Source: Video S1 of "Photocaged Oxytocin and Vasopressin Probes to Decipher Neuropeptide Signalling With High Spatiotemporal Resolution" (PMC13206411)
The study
The authors make oxytocin and vasopressin carrying light-removable chemical cages and test them in cells, neurones and brain slices. DCMAC-OT is oxytocin with a coumarin cage, designed so that light releases unmodified oxytocin.

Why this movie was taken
It is part of the test in living tissue with natural receptor levels. It shows an acute cortical slice (auditory or anterior cingulate cortex; which one is not stated) from an Sst-IRES-Cre mouse. A Cre-dependent virus expresses the calcium indicator GCaMP6s (brighter when calcium rises) in somatostatin interneurones. Single greyscale epifluorescence view. The tests use a 405 nm LED (60 s) and bath-applied DCMAC-OT (1–5 µM; exact dose here not stated), alone or combined; on-screen labels mark treatment. The clock runs 0 to 20 min over 245 frames. Scale bar 100 µm.

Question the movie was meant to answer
Does calcium fluorescence in these neurones change during any of the conditions, and if so when, where and for how long?

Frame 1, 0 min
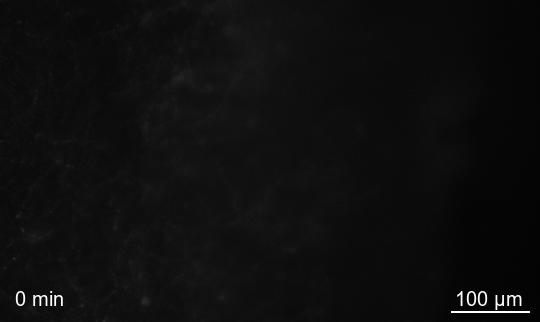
Somatostatin interneurones in this living cortical slice carry the calcium indicator GCaMP6s, and they are at a low, baseline level of calcium fluorescence. These GABA-releasing cells mainly inhibit the dendrites of pyramidal neurones; many, the Martinotti cells, send axons up to layer 1. In other work, some of them express the oxytocin receptor, which typically couples through Gq and phospholipase C to IP3-driven calcium release, and can also depolarise neurones so that they fire and admit calcium through voltage-gated channels. The coumarin cage should keep oxytocin from activating that receptor until 405 nm light removes it, so the test is whether light or caged peptide alone leaves the cells quiet while the combination excites them.

No treatment label is on screen yet. GCaMP6s faintly outlines thin, beaded processes, probably axons and dendrites, and a few blurred patches that may be somata deeper in the slice. Signal fades toward a dark margin, probably the pial or cut edge of the tissue. GCaMP6s is dim at resting calcium, so the faintness fits mostly inactive cells, although low expression or depth would look similar. One frame cannot exclude sparse spontaneous firing, nor show which cells have receptors.

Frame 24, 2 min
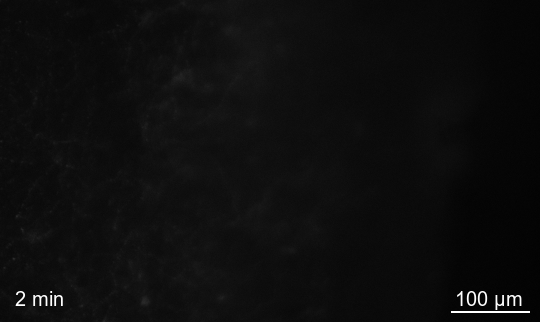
The somatostatin interneurones stay at their calcium baseline through the first two minutes, with no sustained or spreading GCaMP6s rise in any soma. Their neurites are not completely silent: about three times a minute a short stretch or a single varicosity brightens faintly for 5–10 s and then fades, and one varicosity does so repeatedly. This probably reflects sparse spontaneous spikes or synaptic input. The slight overall dimming is too small to read as a fall in calcium; mild bleaching could produce it.

No treatment label has appeared, so this is probably the untreated reference period. It suggests that the slice is not in spontaneous network bursting and that the imaging light is not itself visibly driving these somata. Sampled about every 5 s, the movie could still miss brief transients from single spikes, but a slow, receptor-driven rise lasting tens of seconds should stand out. The neurite blips show that some processes are alive and the indicator works in them; whether the somata can respond remains untested.

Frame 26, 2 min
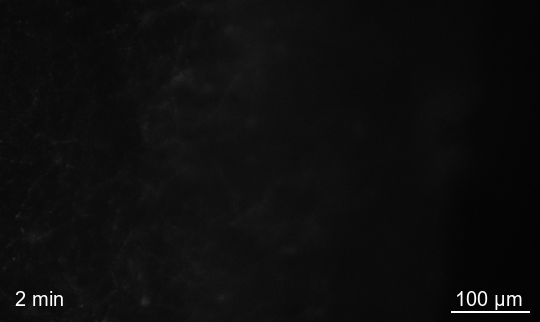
The somatostatin interneurones show a brief, weak burst of local calcium activity, although no soma flares. Within one frame, a Y-shaped stretch of neurite in the mid-tissue brightens together with a haze in the lower, deeper tissue and a few fine processes inside it; a frame later the haze has mostly gone while the Y-shaped stretch is still fading. The rest of the slice and the cell-poor margin do not follow, so this is more likely calcium in out-of-focus neurites or cells than flicker of the lamp or a focus shift. A shared spontaneous input reaching several processes at once could produce it.

With no treatment label yet, this belongs to the probable reference period. It sets a useful threshold: faint activity of this kind, lasting 5–10 s and sparing the somata, occurs without peptide, so a response to released oxytocin should be stronger, recruit somata or recur more often.

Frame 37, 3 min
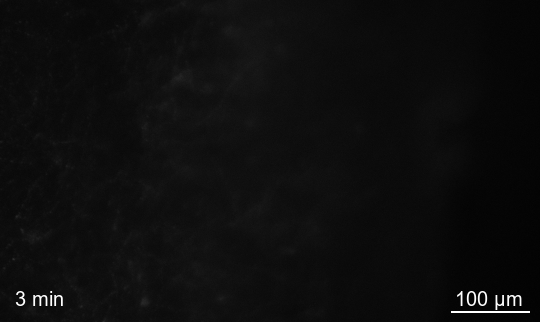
The somatostatin interneurones did not visibly change between 2 and 3 min: GCaMP6s stays at its faint baseline in the beaded neurites and the soma-like patches, and no cell brightens and holds. The small differences in the blurred processes deeper in the slice are no larger than the flicker between neighbouring frames, so they do not count as calcium events.

Still no treatment label is shown, so this is probably more of the reference period. Roughly three minutes of steadiness argues against a slow calcium build-up from slicing damage or from the imaging light, either of which would make a later rise hard to assign to oxytocin. Quiet somata do not prove silent cells, because isolated spikes in dim or deep neurones could go undetected here.

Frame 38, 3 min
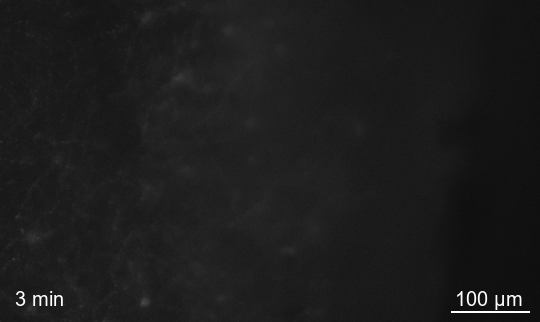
The somatostatin interneurones probably have not raised their calcium here; their resting GCaMP6s has more likely become easier to see because the light reaching the slice changed. The whole field brightens within the same clock minute, including the cell-poor margin beyond the tissue edge, where interneurone calcium could not directly produce signal. Several compact, soma-like patches also stand out better, while the beaded neurites gain little.

One candidate is the 405 nm LED, although no label confirms it. Calcium-free GCaMP holds much of its chromophore in a protonated form that absorbs near 400 nm, so violet light could reveal quiet somata and add tissue autofluorescence without any calcium entry. Coumarin fluorescence from caged peptide arriving in the bath could also raise the background, but would explain the clearer somata less well. A modest calcium rise in those somata remains possible; if real, it should persist after the background falls.

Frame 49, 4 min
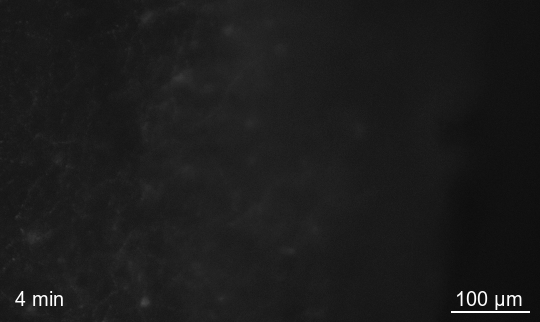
The somatostatin interneurones show no somatic calcium response over these roughly 55 s. GCaMP6s holds near the same low level in the soma-like patches, and the clearest cell body in the upper tissue, with its short tapering processes, neither flares nor fades. Activity is confined to small places: about 40 s into the bright spell an arched neurite beside that cell brightens for 5–10 s, and in the last frame a short stretch lower in the tissue does the same. Such transients look like the weak neurite events of the untreated period, so they need not be driven by the new light.

The diffuse background, including the cell-poor margin, has fallen by only about 3%, so the test proposed earlier, whether the somata stay bright without it, cannot yet be made. That nearly constant level, reached in one step, fits a light source that was switched on and left on, with 405 nm light the obvious candidate although no label confirms it; peptide washing into the bath should have risen gradually. If the cells had begun a receptor-driven response, I would expect some somata to climb or relax independently of their surroundings, and none visibly does.

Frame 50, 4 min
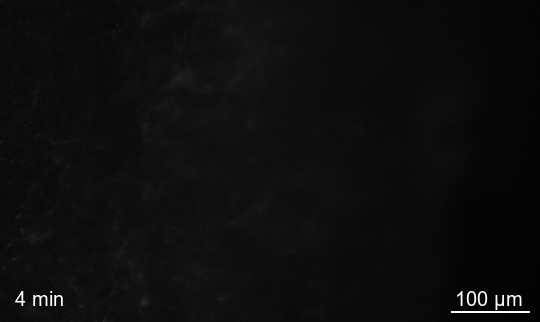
The somatostatin interneurones come out of the bright spell still at calcium baseline, with no sign that any soma was left excited. Compact soma-like patches that had stood out sink back together with the diffuse background and the cell-poor margin, while the beaded neurites and the clearest tapering cell body stay faintly visible. This is the test set earlier: a lasting calcium rise should have outlived the background, and none did. Calcium clearing separately from many cells would be unlikely to coincide with a drop outside the tissue.

The bright spell switched off within one frame after about 60 s, matching the LED protocol, which makes 405 nm light the likely cause although no label confirms it. Violet excitation of calcium-free GCaMP6s plus autofluorescence would explain why quiet somata appeared and then vanished. If so, and if no caged peptide was present, this was a light-alone control without a lasting response; a small rise during the light could have been masked.

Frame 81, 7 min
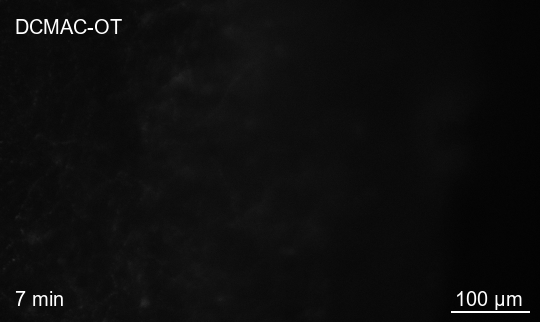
The somata of the somatostatin interneurones stay at calcium baseline from 4 to 7 min, and the bath has now probably been switched to caged oxytocin, as the DCMAC-OT label shows. Their neurites, however, are busier than before the bright spell: short stretches brighten for 5–10 s about eight times a minute, against about three a minute in the first three minutes. The increase began before the label, so it cannot be assigned to the peptide if labels mark application. The violet light may have left the tissue slightly more excitable, or spontaneous activity may simply have drifted upward.

The label has only just appeared, so the peptide may not yet have penetrated the slice, and the quiet somata say little about whether the cage blocks receptor activation. The background has not risen either, so any coumarin fluorescence is not yet detectable under the imaging light.

The bright spell at 3–4 min preceded the peptide, so arriving coumarin can be dropped as its cause; unlabelled 405 nm light alone remains the likelier explanation. It was followed by no delayed response in any soma, but light alone may not be perfectly neutral for the neurites.

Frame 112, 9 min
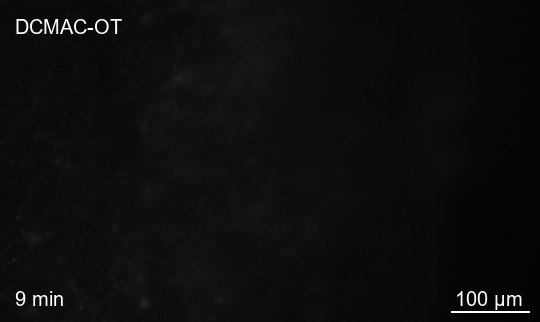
The somatostatin interneurones remain at calcium baseline in nearly all somata through about two and a half minutes of labelled DCMAC-OT, so the caged peptide shows no sign of exciting them as a population without the 405 nm pulse. The one clear exception comes late in clock minute 7, less than a minute after the label: a bushy, roughly soma-sized patch in mid-tissue about doubles in contrast, faintly with processes around it, and is back to rest within about 10 s. Elsewhere, short neurite stretches flicker about six times a minute, no more than just before the label, so they give no evidence for a peptide effect.

This is better evidence than the first labelled frame, because the peptide has had time to reach at least superficial cells, though deeper ones may still see little. The quiet also suggests that the GCaMP imaging light, probably blue, is not freeing enough oxytocin to recruit the somata; coumarin cages can absorb into the blue, so this was a real risk. The cage is the favoured explanation, but too little peptide, few receptors or unresponsive cells would look the same until light is combined with it. The slight uniform dimming fits bleaching, because focus and cell outlines hold.

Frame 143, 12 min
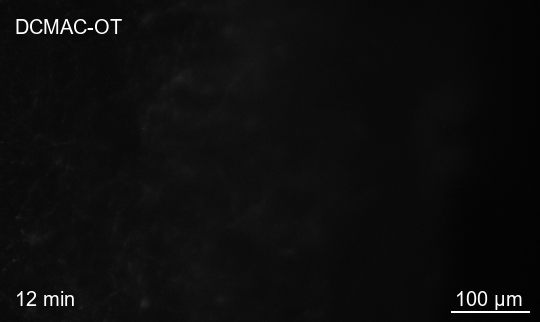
Most somatostatin interneurones stay at calcium baseline through more than five minutes of labelled DCMAC-OT, which strengthens the case that caged peptide does not excite them as a population without the 405 nm pulse. GCaMP6s in the tapering cell body does not climb.

The strongest exception comes at 11 min: one compact soma, about 9 µm across, lights up in the deeper tissue and decays over about 15–20 s. It sits where the violet light had shown a faint resting patch and does not drift between frames, so it is a cell rather than a particle passing in the bath. Its brevity suggests a burst of firing, and shows that the indicator can report activity here.

Five seconds earlier, a curved neurite roughly 100 µm long steps up in GCaMP6s and holds for about 45 s before dropping. Overall focus is steady, so a local calcium rise is likelier than a focus shift. Short neurite events now come about ten times a minute, somewhat more than earlier under the peptide. All this may be spontaneous, but a trace of oxytocin freed by the imaging light or leaking from its cage cannot be excluded; it does not recruit the population.

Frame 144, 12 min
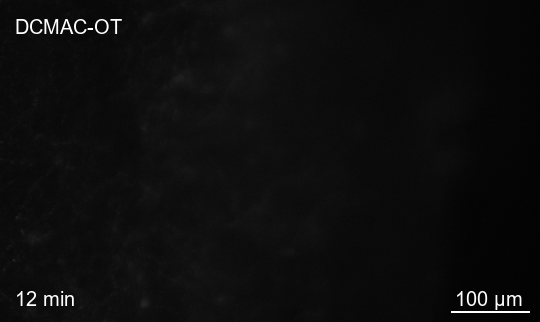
The somatostatin interneurones remain at calcium baseline as a population, still under labelled DCMAC-OT, with no new GCaMP6s rise in the soma-like patches or the tapering cell body.

The small changes are all in neurites of the upper tissue. The thin stretch of the curved process that became active around 11 min dims again after a brief partial return, while a fine process running beside it and another near the upper edge brighten slightly. Neighbouring processes moving in opposite directions are hard to explain by a focus shift. A fade confined to one neurite fits calcium being pumped out after a modest, local rise, perhaps from spontaneous firing or synaptic input.

Nothing recruits somata or builds up over this single 5 s step, so it gives no sign of population-wide activation by caged oxytocin without the 405 nm pulse.

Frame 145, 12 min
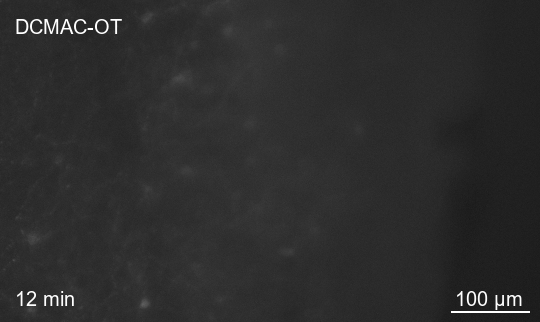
The oxytocin cage is probably being opened now, because the slice seems to have entered its second 405 nm exposure, this time with DCMAC-OT in the bath. The whole field lifts at once, including the cell-poor margin, and compact somata emerge across the deeper tissue while the fine neurites gain little. The timing and spread repeat the 3 min bright spell, which supports violet light as the cause of both, although the label still reads only DCMAC-OT. This time the margin gains more than twice as much light, whereas the resting somata stand out only about as much as before. If the lamp is equally strong, that extra, structureless glow is probably coumarin fluorescence, so it would confirm that the caged peptide has reached the bath and slice.

The somatostatin interneurones cannot yet be said to respond. Violet excitation of calcium-free GCaMP6s would reveal resting somata without calcium entry. Uncaging itself is fast, but receptor binding, Gq signalling and any depolarisation could take seconds or longer, and an early rise could be hidden here.

The decisive comparison is with the first exposure, when no soma flared and all returned to baseline: somata or neurites that flash or stay bright this time would point to released oxytocin.

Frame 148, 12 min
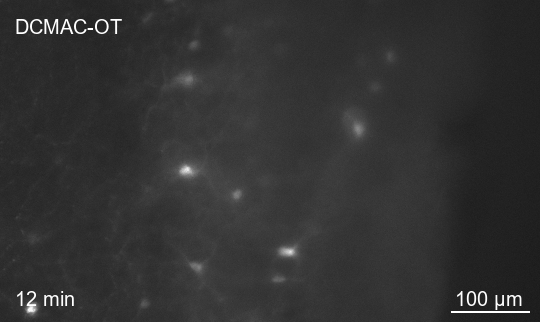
A subset of somatostatin interneurones now raises calcium strongly, the first clear population response in this movie. It starts about 10 s after the light came on and within one frame: an upper soma, the compact rectangular soma and one in the lower corner flare first. In the next frame the upper one has largely faded, the other two stay bright, and at least half a dozen more somata join, some with short dendrites filled in. The newcomers include faint cells close to the tissue margin, so the response spans much of the slice.

This staggered, cell-by-cell timing cannot come from illumination, and the background had just dipped slightly before the flares. Several responders match the faint patches seen under presumed violet light, so those were resting interneurones. The tapering cell body in the upper tissue does not itself respond yet, although a soma about 10 µm beside it does.

The earlier light-alone and caged-peptide periods produced nothing comparable across the population, so released oxytocin is the favoured cause. In young visual cortex, oxytocin depolarises most of these cells even with fast synaptic input blocked (PMC7846278), so a direct action is plausible. Such sharp rises probably reflect burst firing and calcium entry, although Gq-driven store release could contribute. Excited neighbours may add drive, and photolysis by-products are not excluded. Persistence is not yet known.

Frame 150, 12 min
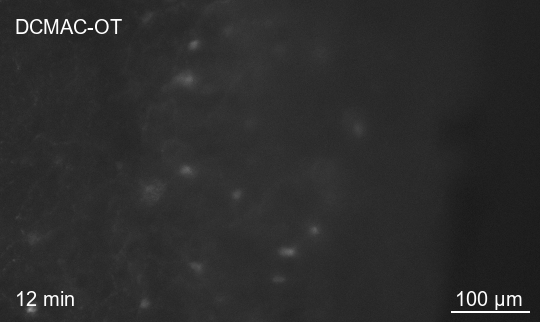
The somatostatin interneurones are now coming down from their first burst of calcium, while others are recruited and at least one fires again. Over about 10 s, the early responders, including the rectangular soma and the one in the lower corner, lose much of their GCaMP6s signal, and their filled dendrites fade. About 5 s in, the small upper soma that had flared first and faded flares a second time, as strongly as before; the cell beside the rectangular soma also lights up, exactly where the isolated flash occurred at 11 min, so that cell can be excited more than once. Both then dim. Repeated bursts in a single cell fit a depolarised neurone firing in episodes better than one prolonged calcium release. Background falls slightly too, so changing light may account for part of the dimming, but not for the unequal decay between cells.

A mottled patch roughly 30 µm across also appears, at the site of the bushy patch that brightened at 7 min, and holds its signal better than the somata. Its texture could mean a tuft of fine neurites or, more speculatively, an astrocyte with off-target expression.

Many somata remain visible, but whether this is lingering calcium or resting GCaMP6s revealed by violet light is unresolved. A brief burst is shown; a sustained response is not yet.

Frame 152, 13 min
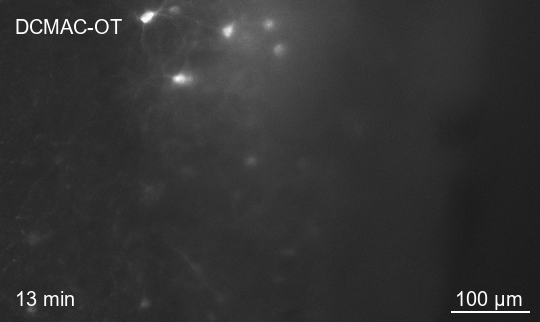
The somatostatin interneurones are continuing to respond as a relay, and the newest set is at least as bright as the first. About 5 s in, a pair near the upper tissue, another pair in the middle and one at the lower edge flare while earlier responders keep fading. By 13 min on the clock two more upper somata light up intensely, and so does the tapering cell body, about 10 µm from a neighbour that flared earlier; it was therefore late rather than unresponsive. Thin neurites fill between them. The mid-tissue pair is already dimming.

The haze around this upper group rises by about a third while the cell-poor margin rises by only a few per cent, so it is probably scattered GCaMP6s light from active neurites and deeper cells, not illumination. The near-synchrony could reflect shared excitatory drive or gap-junction coupling, which is common between these cells in other slices (PMC6627222, PMC4913317), on top of direct receptor action.

Earlier responders have sunk close to invisibility at unequal rates, so much of their glow was clearing calcium. The mottled patch has faded too. Individual bursts are short, but the population response is outlasting them.

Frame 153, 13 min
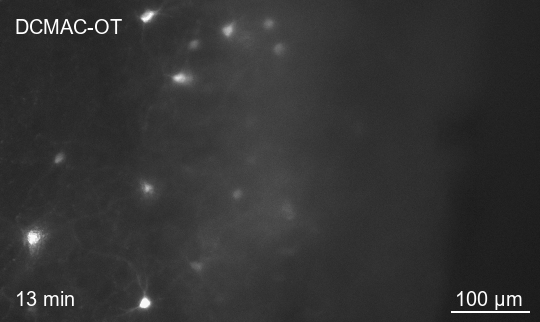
The excitation of somatostatin interneurones now reaches the lower tissue, while the upper group is only partly quiet. Within the same clock minute, a soma at the lower edge goes from barely visible to one of the brightest cells, filling two or three dendrites, and the star-shaped soma far from the tissue margin flares as strongly. In the same 5 s, three cells that had burst and faded earlier, including the small upper soma for its third time, brighten again, more weakly. The intense upper somata stay lit but dimmer, with their neurites fading, while one in mid-tissue drops back to near invisibility. Haze falls around the upper group and rises among the lower cells while the margin holds level, supporting my reading of it as scattered light from active tissue.

Dendrite filling suggests firing with voltage-gated calcium entry in the lower-edge cell. New cells and repeat cells rising together suggest that released oxytocin depolarises many neurones, which then burst on partly shared input; repeated bursts, or added store release, could also slow the upper decay.

Two lower responders have a compact core inside a bushy halo, one of them overlapping the mottled patch seen earlier, so that patch could be a soma with fine neurites; an astrocyte with off-target expression remains possible.

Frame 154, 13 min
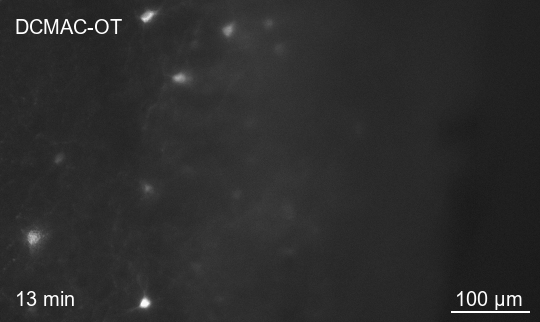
The somatostatin interneurones are quieting unequally: several still hold high calcium while the haze and the fainter somata sink around them. The two brightest upper cells, a third beside them and the lower-edge soma stay clearly lit. The lower-edge cell's dendrites have largely faded, as expected if firing has slowed, because thin branches usually clear calcium faster than a soma. The cell with the bushy halo has lost much of its bright core, and its smaller mid-tissue counterpart is dimming too. The cells that had just burst for a second or third time have already sunk back, so their repeats were short.

The light is still on: the cell-poor margin has fallen by only about 5% and stays far above its level before the second bright spell, which began about 45 s ago. The fading of the faint round somata and the haze over the deeper tissue must therefore be mostly falling calcium, not loss of violet excitation. No new soma flares in this frame, the first such pause since the last wave spread. Whether the surviving somata outlast the light must wait for later frames.

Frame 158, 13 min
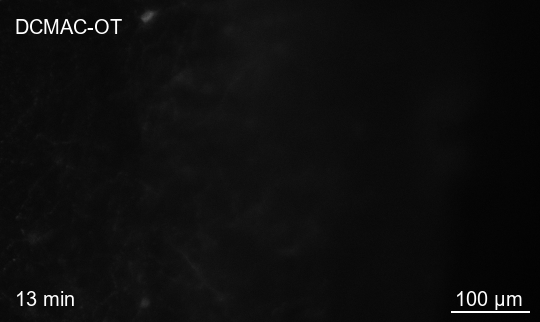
Most somatostatin interneurones have now cleared their calcium, and they did so before the illumination changed. Over about 15 s, the mid-tissue somata, the bushy cell and two of the bright upper cells sink toward invisibility at unequal rates while the background stays nearly level and no further wave of somata starts. The lower-edge soma fades more slowly and the uppermost slowest, which argues against simple bleaching.

Only then does the whole field drop within one frame, cell-poor margin included, so the 405 nm light probably ends here, about 65 s after it began. Few somata were distinct just before that drop, so most of their glow had been calcium, not violet-lit resting GCaMP6s. The uppermost soma keeps decaying at the same pace across the switch-off, losing about a quarter of its contrast every 5 s, as a calcium signal excited by the imaging light should.

The main burst therefore subsides during the exposure, when released oxytocin should still be present. Firing adaptation, receptor desensitisation or renewed local inhibition could end it. The uppermost soma remains visible after the light, but one frame cannot show lasting calcium elevation.

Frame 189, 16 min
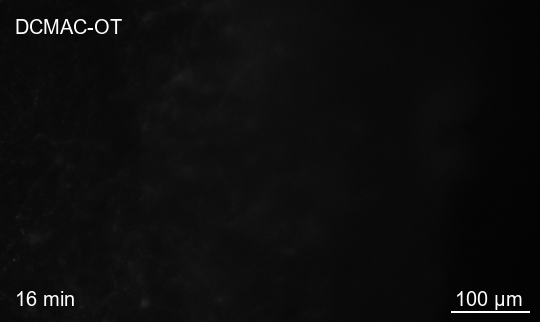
The somatostatin interneurones return to calcium baseline, but through an aftermath of weak activity rather than at once. The uppermost soma, the last one clearly lit after the presumed 405 nm pulse, fades to near invisibility within about 25 s, so its glow was the tail of its burst; a thin oblique neurite in the lower tissue fades within about 10 s. About 15 s after the light, a blurred, probably deep cell flashes once and decays over about 10 s. Short neurite events come about 19 times a minute for the first 100 s, roughly twice the rate just before the pulse, and still about 11 a minute toward 16 min. Some processes active before the pulse, such as an arched and a curved neurite in the upper tissue, take part again.

No second population wave appears in the somata. Oxytocin still present may keep the network mildly excited after the main burst has ended, or the violet light itself may do so, since neurite events also rose after the first exposure. The burst had already subsided under the light, so receptor desensitisation or firing adaptation probably contributes. The return of the lower-edge soma and the tapering cell body to their earlier dim level argues against lasting calcium overload from photodamage. Whether the somata could burst again is untested.

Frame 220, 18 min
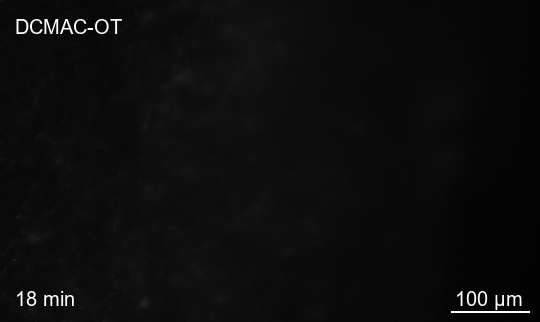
The somatostatin interneurones settle fully from 16 to 18 min: they stay at calcium baseline, with no second wave of GCaMP6s signal in any soma. The excess neurite activity that followed the pulse has gone too, and short stretches now brighten only about three times a minute, the rate seen at the very start of the movie. The faint glow of the lower-edge soma and the tapering cell body holds nearly level, which supports reading it as resting indicator, since calcium left over from the burst should have kept falling. The slow, uniform dimming of the field fits slight bleaching.

About three to five minutes after the presumed 405 nm pulse ended, the oxytocin response shows no delayed or recurring phase, and its weak aftermath has also ended. The label still reads DCMAC-OT, so if caged peptide remains in the bath, it again fails to excite these cells without violet light. This quiet cannot separate loss of released oxytocin from receptors that are still desensitised; a second pulse or added free oxytocin would be needed. Brief, isolated spikes could still go unseen.

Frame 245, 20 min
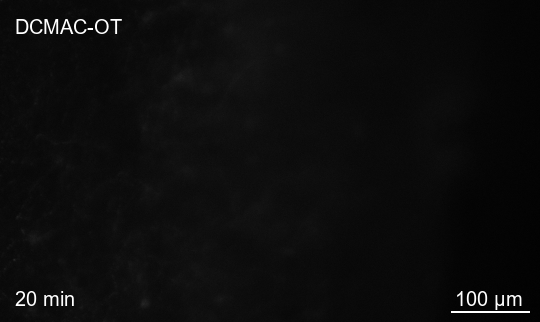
The somatostatin interneurones did not visibly change from 18 to 20 min and end the movie at calcium baseline. GCaMP6s stays faint and level in the lower-edge soma and the tapering cell body, with no flash or slow climb in any soma; only the sparse neurite blips of the untreated slice continue, about three a minute.

The response to the combination is therefore a single somatic episode of under a minute, made of shorter bursts staggered between cells and repeated in some, followed by up to about three minutes of raised neurite activity. Presumed light alone, and caged peptide alone apart from one bushy patch at 7 min and one soma at 11 min, lit no population of somata, which fits oxytocin freed from its cage driving these cells.

That cause is still inferred. Neither light pulse is labelled, the combination was seen once, and a second pulse could differ from a first. The movie also cannot show whether the receptor acts in these cells or in their excitatory inputs; the antagonist experiment can test receptor dependence, but bath-applied antagonist would not settle which cells carry it.

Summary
Somatostatin interneurones are GABA-releasing cells that mainly inhibit pyramidal-cell dendrites. In young visual cortex, oxytocin depolarises most of them even with fast synapses blocked (PMC7846278). DCMAC-OT should be unable to do this until 405 nm light removes its cage.

Here the somata stayed at GCaMP6s baseline from 0 to 3 min, with about three faint neurite events a minute. A field-wide lift at 3–4 min, probably 405 nm light, revealed resting somata but left none excited; neurite events then rose to about eight a minute. Under labelled DCMAC-OT (about 7–12 min) the population stayed quiet, apart from a bushy patch at 7 min, one soma at 11 min and similar neurite activity. The field lifted again at 12 min, by more than twice as much, probably because coumarin now glowed in the bath. About 10 s later somata began to flare, and over the next 30 s about twenty did so at staggered times, some repeatedly and some filling their dendrites. Most cleared their calcium before the lift ended at 13 min, and the last bright soma faded within about 25 s. Neurite events stayed raised until about 16 min, then returned to the starting rate.

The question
Yes: calcium fluorescence rose strongly during the apparent combination of DCMAC-OT and 405 nm light, at 12–13 min. The rise occurred in scattered somata and some dendrites, each for seconds to tens of seconds, and in the population for under a minute. Comparing the dim 12 min frame with the 13 min frame shows it; the 20 min frame shows recovery. The 4 min frame, late in the presumed light-alone spell, lacks these flares, and caged peptide alone gave no population response.

The movie answers timing and place clearly but cause only partly. Light is unlabelled, each condition appears once in fixed order, and small rises under violet light could be masked. The companion movie, described as including an oxytocin receptor antagonist, shows the same two lifts in another slice, yet only one soma brightens clearly, weakly and in the last lit frame. This supports receptor dependence, though it is one slice whose antagonist is not labelled on screen.

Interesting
1. The interneurones fire as a relay, in near-synchronous groups, and single cells burst up to three times. Oxytocin may excite them through shared inputs or gap junctions as well as directly. The staggering and repeats are clear, their cause uncertain. Blocking glutamate receptors, sodium channels or gap junctions in turn, with faster imaging, would test this.

2. The last wave starts about 40 s into the light, and most somata quieten while it is apparently still on. Firing adaptation, receptor desensitisation or mutual inhibition could limit the response. I am fairly sure of the timing, not the mechanism. Repeated pulses, prolonged free oxytocin and GABA-receptor block, with patch recordings, would separate these.

3. Responsiveness is uneven but broad: most resting somata revealed at 4 min flare, including the patch nearest the tissue margin (at 12 min) and the tapering cell (by 13 min), while one round, soma-like patch in the deeper upper tissue never does. Receptor level, depth or peptide access could explain it, or it may not be a living cell; confidence is low. Free oxytocin followed by post hoc receptor in situ hybridisation would test it.

